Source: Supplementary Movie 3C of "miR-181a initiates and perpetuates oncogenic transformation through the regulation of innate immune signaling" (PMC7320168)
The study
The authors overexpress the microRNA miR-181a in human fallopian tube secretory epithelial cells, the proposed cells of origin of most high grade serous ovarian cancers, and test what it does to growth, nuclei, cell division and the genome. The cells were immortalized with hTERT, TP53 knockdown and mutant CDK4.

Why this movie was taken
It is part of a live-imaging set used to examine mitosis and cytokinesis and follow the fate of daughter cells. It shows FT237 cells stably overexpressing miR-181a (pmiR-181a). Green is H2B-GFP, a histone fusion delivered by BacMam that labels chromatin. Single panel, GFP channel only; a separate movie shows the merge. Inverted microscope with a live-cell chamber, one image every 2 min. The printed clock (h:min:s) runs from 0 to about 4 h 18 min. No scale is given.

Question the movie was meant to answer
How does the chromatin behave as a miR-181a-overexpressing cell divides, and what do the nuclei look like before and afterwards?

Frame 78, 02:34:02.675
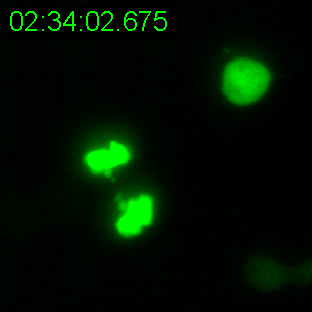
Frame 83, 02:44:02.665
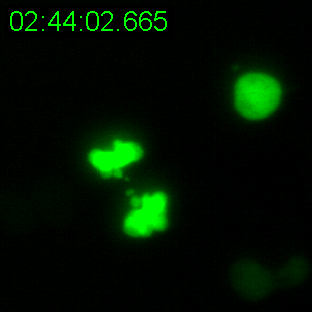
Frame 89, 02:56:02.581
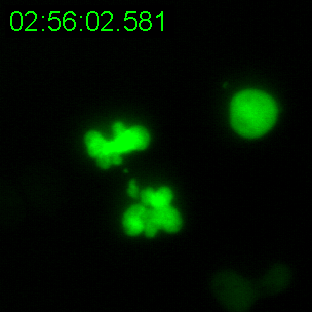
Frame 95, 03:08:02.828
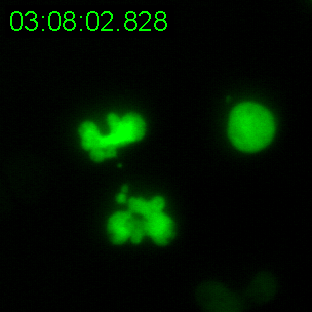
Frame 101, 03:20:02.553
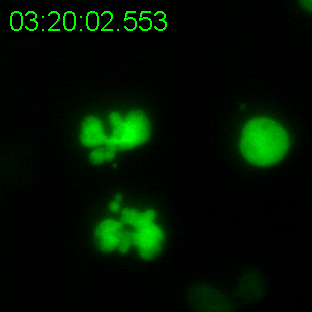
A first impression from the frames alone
Both daughters rebuild stable multilobed nuclei, one a ring and one petals, and decondensation sharpens the lobes instead of fusing them. Frames: from about 144 min both chromatin sets enlarge as clusters of rounded lobes. One opens around a central gap by about 188 min. In the other, one lobe becomes a bead on a narrow neck and the small lobes separate further by 258 min. The shape persists for about 2 h after anaphase. Knowledge: telophase chromosomes are normally clustered into one disc and wrapped in one envelope; a pole-side hole or poorly cross-linked chromosome groups can give ring-shaped or fragmented nuclei. Inference: almost the whole set, not only the lagging material, appears to have been enclosed in separate or constricted compartments. This suggests a nuclear assembly defect (chromosome clustering, BAF or lamin recruitment) in addition to a segregation error. An alternative is that long mitosis left the chromosomes scattered, or that the ring formed around a spindle pole or clustered extra centrosomes.

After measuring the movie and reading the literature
Dividing cell gives two lobed daughter nuclei
After one slow, untidy division, both daughter cells rebuilt nuclei made of rounded lobes instead of a smooth ball, one of them with a central gap, a shape the source paper already counts and pictures as abnormal multilobed daughters.

The tests that would decide the cause (envelope or BAF label, centrosome label, z-stacks, H2B controls matched for mitotic duration) cannot be run on these movies. What follows is what is seen in one cell and three comparison divisions.

A fallopian tube cell overexpressing miR-181a enters mitosis with a cleft nucleus, spends about 85 minutes between envelope breakdown and anaphase with chromosomes straying from the main mass, then divides with bridging and lagging chromatin. Both daughters (2 of 2) rebuild lobed nuclei that never become smooth in the remaining two hours. Solidity falls from 0.96-0.97 to 0.80 and 0.84, while a smooth neighbour keeps 0.97-0.98 with no outline concavities. The separately scaled merge movie shows the same shapes.

Parts of the description fail. Until about frame 84 roughly half of each nucleus is saturated, so part of the sharpening is the display becoming readable. Further separation is seen in the upper daughter only (1 of 2). In the lower, about six lobes around a gap become two large lobes joined by strands, concavities fall from 6 to 4-4.5, and internal contrast does not rise. The gap is real but partial: it drops to 0.46 of the nuclear median yet stays far above background, so a through-hole is not shown.

Other pmiR-181a divisions give similar nuclei. Counting all four by eye, 8 of 9 daughters are lobed and 2 of 9 form rings. The authors selected all four for division defects, so these are not frequencies. One scrambled division with another reporter gave 0 of 2.

The simplest account is that chromosomes reached the poles in a ragged arrangement and envelopes formed around that outline; flattening then opened the lobes and gap. Against it, the anaphase sets look compact, though saturated. A separate assembly defect is possible, but 4 of 4 divisions also had an error and no envelope protein was imaged, so the two cannot be separated, and no effect of miR-181a itself can be claimed from these movies.

The paper already covers the core: Fig. 3f shows evidently this cell with its lobed daughters, multilobation is a named defect, circularity is quantified, and abnormal daughters dominate Fig. 3g. Supplementary Figs 2-4 were not available. Ring-shaped nuclei are a known marker of chromosomal instability (PMC10822581). Left over are the time course and the difference between the daughters in one cell.

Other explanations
1. Intrinsic nuclear assembly defect (BAF cross-bridging, lamin recruitment) in addition to the segregation error (~20%). For: nearly all the chromatin is lobed, not only lagging pieces; lobing follows divisions with different errors; the paper reports frequent nuclear rupture, which fits but is not specific. Against: 4 of 4 divisions also had a segregation or cytokinesis error; no envelope marker; most lobes appear still connected.
2. Ring formed around a spindle pole or clustered extra centrosomes (~10% as main cause; could also add to the best explanation). For: central gap in 2 ring nuclei (main, 3E). Against: no tubulin or centrosome label; the gap widens during spreading, so stretching fits too.
3. Deformation after mitosis by spreading, actin or microtubules (~8% as main cause). For: daughters are round at frame 78 and flatten by frames 86-95, when lobes and gap open. Against: outline lobes begin at frames 79-84; the flat neighbour stays smooth.
4. Projection, saturation or display (<5%). It hides early lobes and accounts for part of the apparent sharpening, but not for lobes in unsaturated frames or in the merge movie.
5. Apoptotic fragmentation (<2%): chromatin dims and swells, cells spread and stay attached.

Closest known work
Nearest: PMC7320168 (source, opened): same cell and the same multilobed daughters, counted in bulk; left over are the time course, the difference between the daughters, and the ring.
PMC10822581 (QATS, opened): toroidal nuclei, 'doughnut-like shape with a void', a chromosomal-instability marker in 80% of screened cell lines (citing Almacellas 2021). Same kind of nucleus; differs in scoring DAPI images without miR-181a. It requires a void similar to background, which the gap here is not. So the ring itself is not new as a kind.
PMC11379398 (opened for search words): Drosophila Ankle2/PP2A/BAF reassembly; errors give aberrantly shaped nuclei and micronuclei. Same class of outcome; a defined assembly defect, not tested here.
PMC11602486 (opened for search words): Kif18A/Cdk1; alignment needed for proper daughter nuclei. Same logic as the best explanation; no ring in the passages read.
PMC11835388 and PMC6051344 (abstracts only): BAF cross-bridging; fate of micronuclear chromosomes.
Three ids tried from memory were not in the collection and are not used as evidence.

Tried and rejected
Local-maximum and distance-transform lobe counts undercount lobes (1-4) and were replaced by outline concavities, which are medians over six-frame bins and were not tested on a nucleus with a known lobe number. Automatic hole measurement in 3E failed after frame 86 because the nucleus merges with a bright neighbour, so the later 3E ring rests on the montage in a check. A threshold at 50% of peak loses lobes of the upper daughter in some frames (area jumps to 1073-1389 px) and was not used. Searches for donut nuclei with centrosome defects, lobed nuclei after multipolar exit and Kif18A lobed nuclei returned no direct match.

